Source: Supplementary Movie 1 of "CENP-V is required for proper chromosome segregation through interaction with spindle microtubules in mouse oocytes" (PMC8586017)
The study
The authors ask what CENP-V, a little-described protein first found at kinetochores of dividing human cells, does in mouse oocyte meiosis. They compare oocytes with and without the Cenp-V gene and study the purified protein on microtubules.

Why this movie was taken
It is part of the basic description of where CENP-V is found. A live wild-type (Cenp-V+/+) oocyte, injected with mRNA at the arrested germinal vesicle stage, is filmed as it matures in culture. Green is CENP-V-GFP (the injected, tagged protein), cyan is H2B-RFP (chromosomes), magenta is SiR-Tubulin (a dye for microtubules). One panel, three colours overlaid. Filming starts just before germinal vesicle breakdown. Airyscan confocal stacks were taken every 30 min; the related figure shows maximum projections, and this movie is probably shown the same way. The printed clock appears to be h:min, from 00:00 to 13:00. Scale bar 10 µm.

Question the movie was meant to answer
Where is CENP-V in the oocyte relative to chromosomes and microtubules, and does its location change during maturation?

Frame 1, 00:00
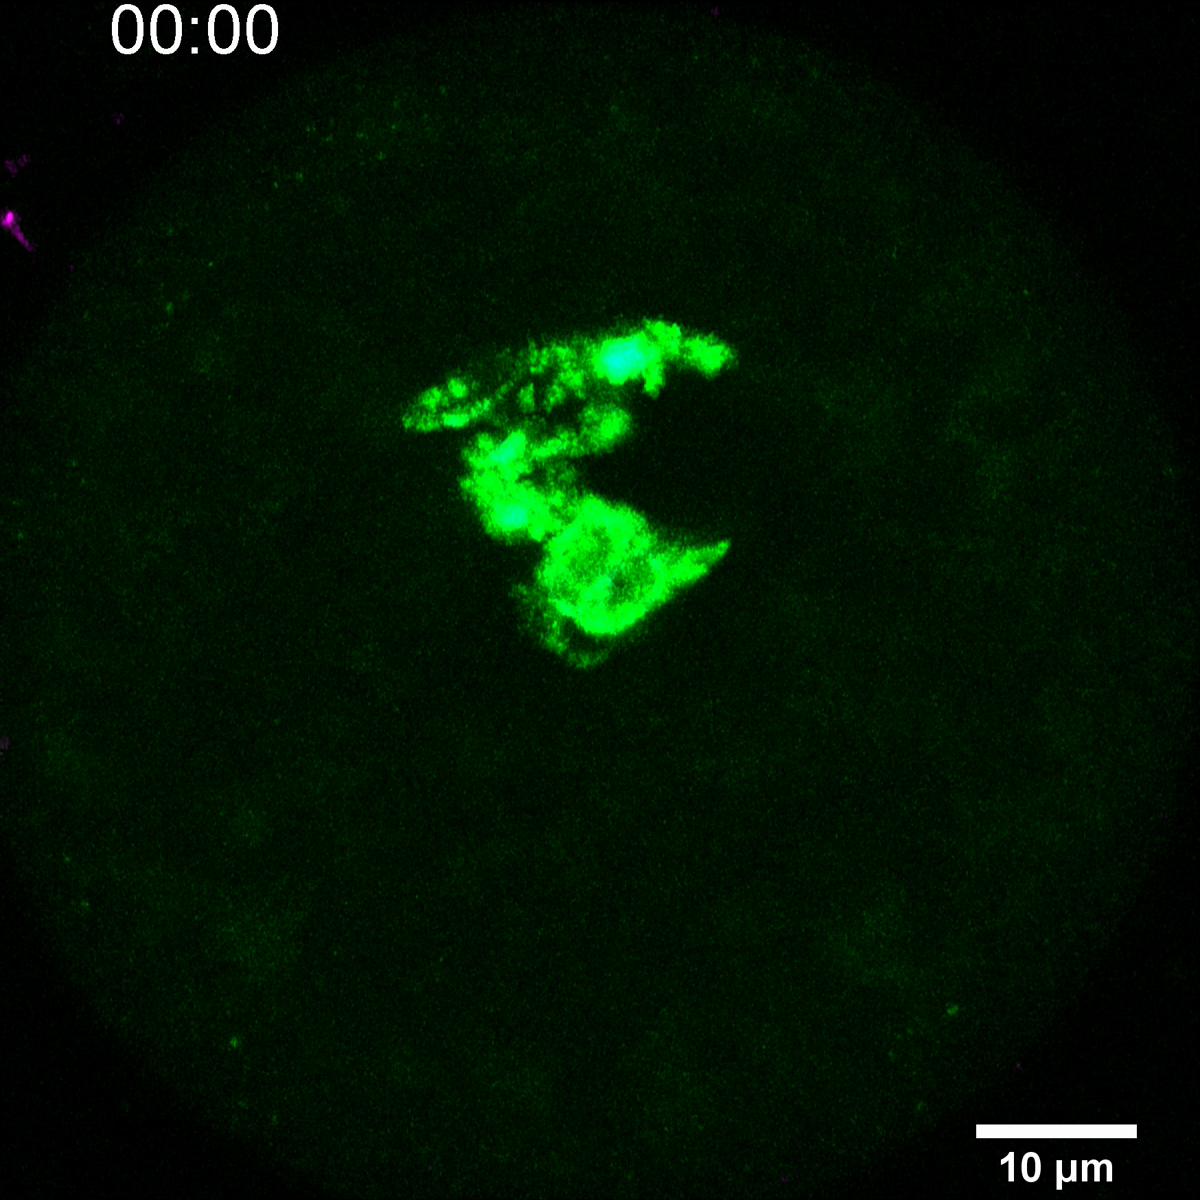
The mouse oocyte is a very large cell, arrested in prophase of meiosis I with its duplicated, recombined chromosomes held in a big nucleus, the germinal vesicle. Once it resumes meiosis, Cdk1 activation breaks that nucleus down and condenses the chromosomes. Having no centrioles, it then builds a spindle from many microtubule-organizing centres (MTOCs) and from nucleation near chromatin, moves the spindle to the cortex and expels half the homologues in a small polar body. CENP-V came to notice at mitotic kinetochores, so the film asks whether it stays with chromosomes or joins the microtubules as this happens.

The oocyte is still at the germinal vesicle stage or right at its end. CENP-V-GFP is concentrated in an irregular, folded territory about 20 µm across, bright enough to clip, and H2B-RFP lies within it, so the protein is mostly nuclear and probably chromatin-bound. It coats broad stretches rather than paired kinetochore dots. H2B also draws a ring about 7–8 µm across inside the largest lobe, probably the heterochromatin shell that surrounds the nucleolus in late germinal vesicles (PMC11503394). The empty bay beside the chromatin is no brighter than cytoplasm, so little CENP-V-GFP seems free in the nucleoplasm. No spindle or microtubule asters stand out with SiR-Tubulin, as expected before breakdown. Because the tagged protein comes from injected mRNA, its abundance may exceed the natural level and exaggerate this coating.

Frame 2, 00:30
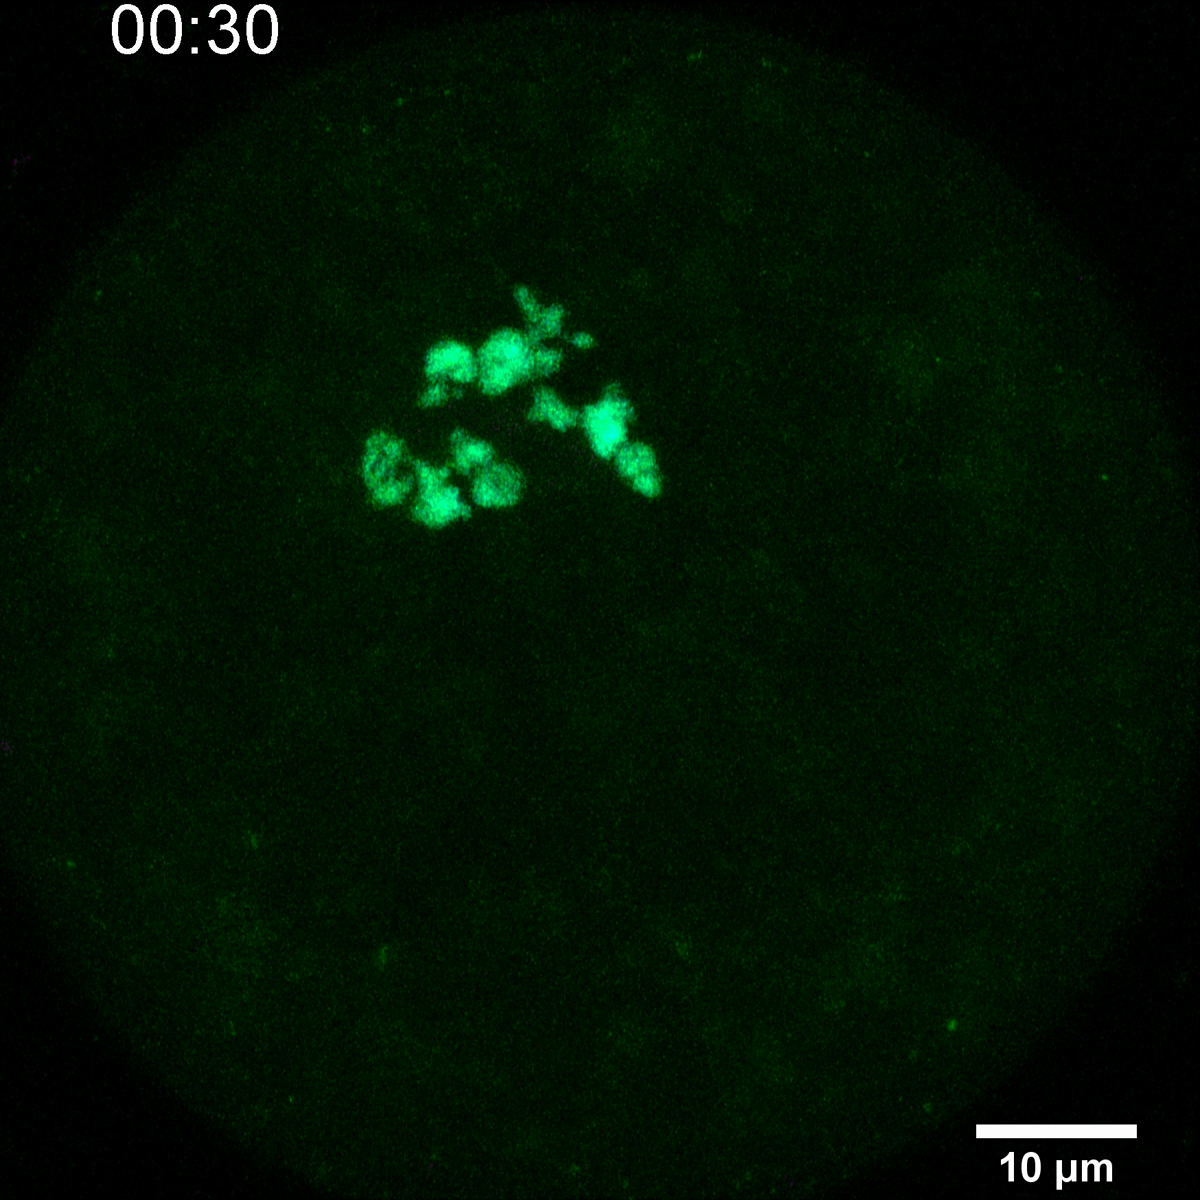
The oocyte is condensing its chromosomes for meiosis I and has probably just broken down, or is breaking down, its germinal vesicle. In half an hour the continuous folded chromatin has resolved into about a dozen compact clumps, most 2–4 µm across. A mouse oocyte has 20 bivalents, so some clumps probably hold more than one. Cdk1-driven condensin activity is the likely cause. The group has also shifted several micrometres while the cell outline stayed put, which would fit chromosomes freed from the nuclear envelope, though that envelope is unlabelled.

Most CENP-V-GFP has left the chromatin in the same step. Its total over the chromosome territory falls at least fourfold, a minimum because the first frame is clipped, while H2B-RFP there roughly doubles. Compaction alone would have concentrated both proteins, so CENP-V-GFP was probably released or degraded as the nucleus opened, perhaps under Cdk1 control. The cytoplasm brightens only slightly, as dilution into its large volume would predict. The remainder still overlaps H2B across whole clumps rather than at kinetochore-like points. SiR-Tubulin still shows no spindle.

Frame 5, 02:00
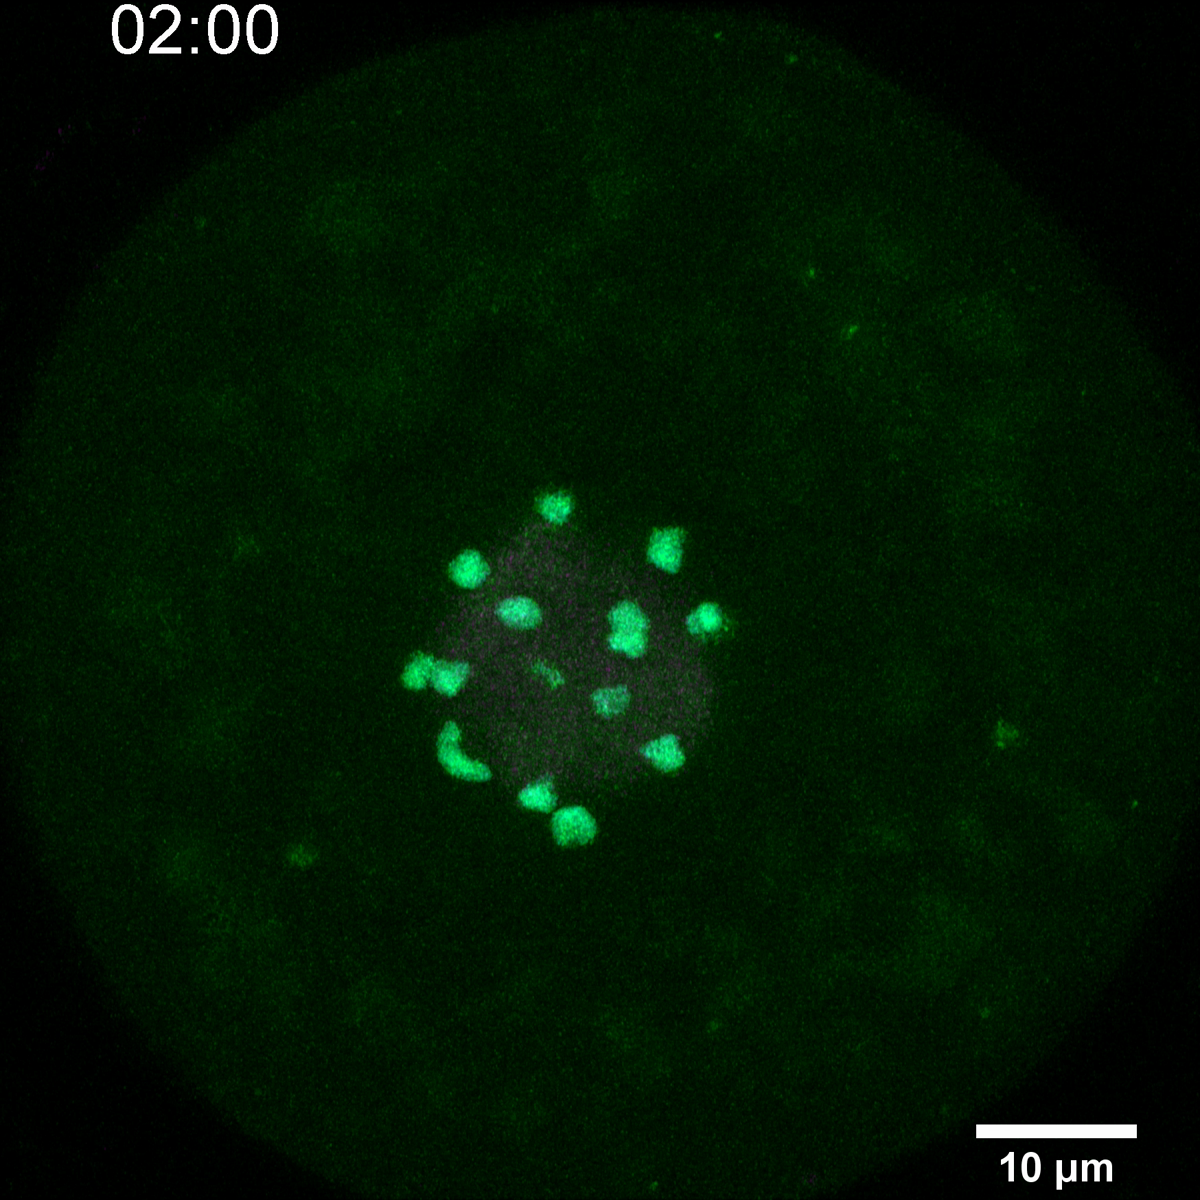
The oocyte has begun building its meiosis I spindle, as a microtubule ball with the chromosomes around it. A faint SiR-Tubulin haze between the chromosomes by 01:00, joined into a roughly 17 µm mass by 02:00, implies that the germinal vesicle envelope had opened. In mouse oocytes many acentriolar MTOCs and regulators such as TPX2 drive this assembly; a RanGTP gradient surrounds the chromatin but is dispensable for the first spindle (PMC2556383). No poles stand out yet. The clumps have resolved into about a dozen compact bodies, many at the ball's rim, probably spread by motors and the expanding microtubules. Fewer than 20 bivalents are distinct, so some overlap or lie outside the stack.

The chromosome group moved roughly 15 µm, ending near the cell centre, fastest before 01:00, perhaps by actin-dependent centring, although oocyte rotation could contribute.

CENP-V-GFP still coats whole chromosomes and holds a steady ratio to H2B, so the loss at breakdown has not continued. It also fills the ball, at about 1.8 times the surrounding cytoplasm, and at 01:00 made a diffuse patch beside the chromosomes. It does not follow individual microtubules here, so this may be a soluble pool as much as bound protein.

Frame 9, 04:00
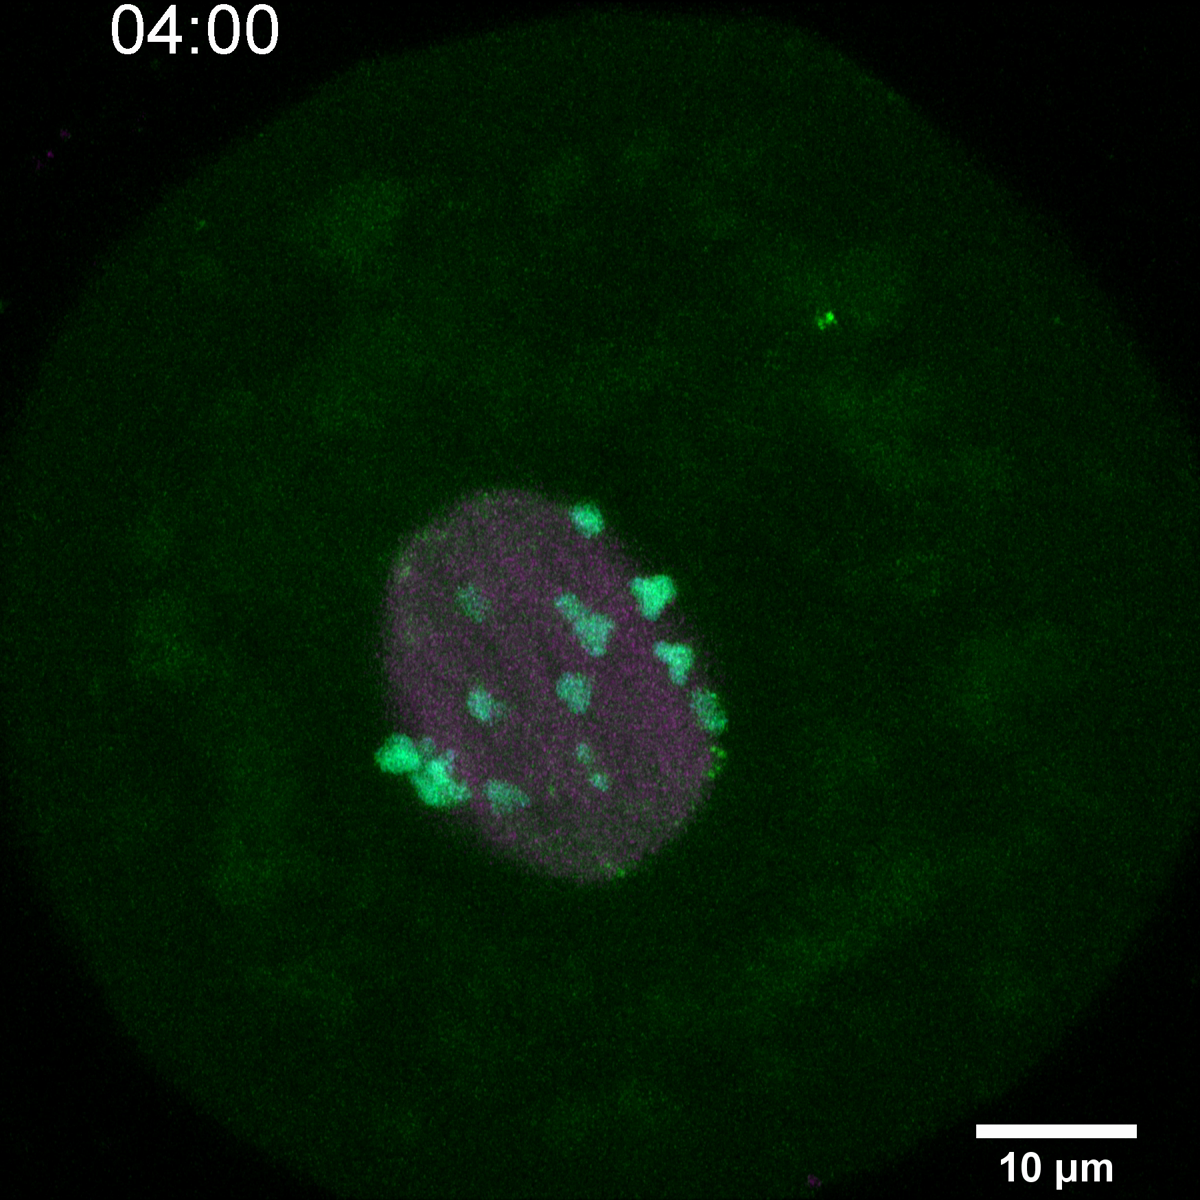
The oocyte has turned its microtubule ball into an elongated spindle and entered prometaphase I. SiR-Tubulin in the mass rose steadily from 02:00, more than doubling, while the length changed only modestly until 03:30; in the last half hour it stretched from roughly 19 to 25 µm, with width near 17 µm. Its ends are still blunt. In mouse oocytes, kinesin-5 (KIF11) separates MTOC fragments and distributes them between the forming poles (PMC4501430), probably the force here. The bivalents have cleared one end and lie along the flanks and across the spindle face, as if gathering into a loose belt before alignment.

CENP-V-GFP still coats whole bivalents, and its ratio to H2B is unchanged, so the bluer look of those over the spindle comes from overlying tubulin. The diffuse spindle CENP-V-GFP stays near 1.9 times cytoplasm, almost even from end to end, although tubulin has doubled. Recruitment in proportion to microtubules is therefore not seen yet. Small CENP-V-GFP specks with little H2B also appear at the spindle edge near one end, perhaps at MTOCs, which are unlabelled.

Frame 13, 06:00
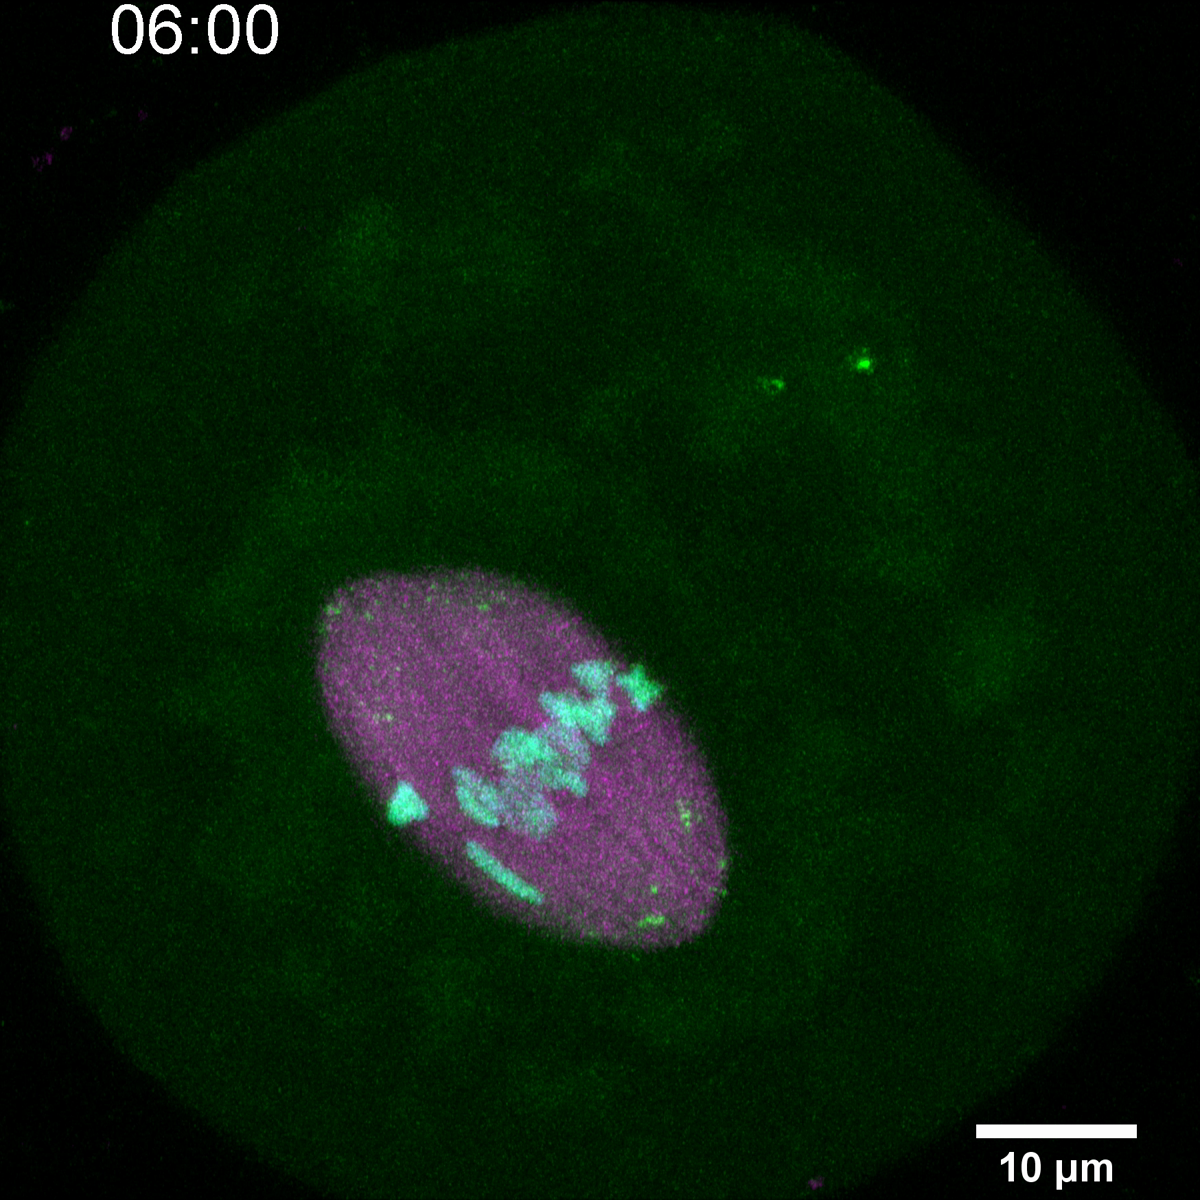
The oocyte has gathered its bivalents into a rough equatorial plate and moved from prometaphase I toward metaphase I. They closed into a belt by 05:00, with the clearest tightening by 05:30; one lying outside the spindle at 04:30 was no longer separate at 05:00, so it was probably captured. A rod-shaped bivalent still lies off the plate along the spindle axis, probably stretched by opposing pulls on its homologous kinetochores. The spindle lengthened from about 25 to 31 µm, kept its width, and nearly doubled its tubulin in steady steps, as microtubules probably multiplied and stabilised. It also turned and shifted about 4–5 µm, to sit about 8 µm off-centre, perhaps early migration.

CENP-V-GFP still coats whole bivalents, without kinetochore dots or a visible fall. The diffuse spindle pool has now grown, with its excess over cytoplasm up by roughly half, less than the tubulin gain. Part of that rise may reflect new tagged protein, since the cytoplasm is brightening too. CENP-V-GFP specks now cluster near both poles, consistent with MTOCs.

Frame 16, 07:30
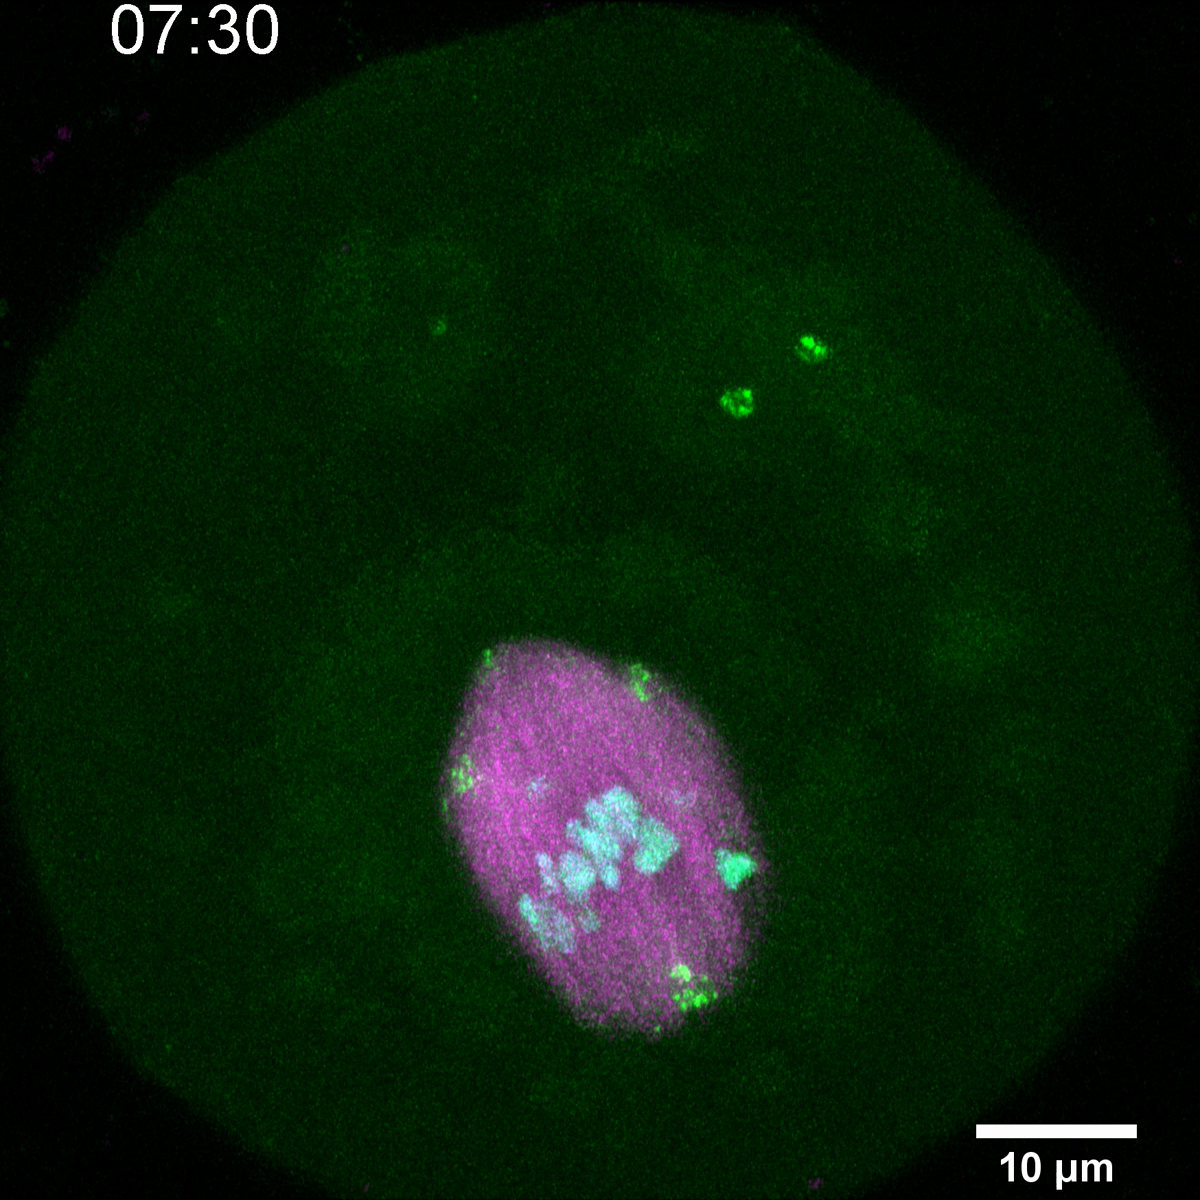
The oocyte appears to be moving its spindle toward the cortex and turning it to point outward. The spindle centre shifted about 7 µm, roughly 4 µm of it away from the cell centre, with the leading pole now about 13 µm from the edge. In mouse oocytes actin drives this migration. The spindle's projected length fell from about 31 to 26 µm, probably mostly tilt in depth, though real compaction is possible.

The belt loosened at 07:00 and regrouped by 07:30, when the rod-shaped bivalent was no longer distinct off the plate. At least one stays on the flank, so alignment is incomplete.

CENP-V-GFP specks have coalesced into larger clusters, one at the leading pole and several around the broader trailing end, as merging MTOCs would. Two cytoplasmic foci opposite the spindle also grew and a faint third appeared by 07:00; these may be free MTOCs, though they show no tubulin asters, or aggregates. Plate and flank bivalents both keep CENP-V-GFP, so no loss from the plate is shown. The spindle's diffuse CENP-V-GFP reaches about 2.3 times cytoplasm, while cytoplasmic signal itself has nearly doubled since the start, as continued translation of the mRNA would give.

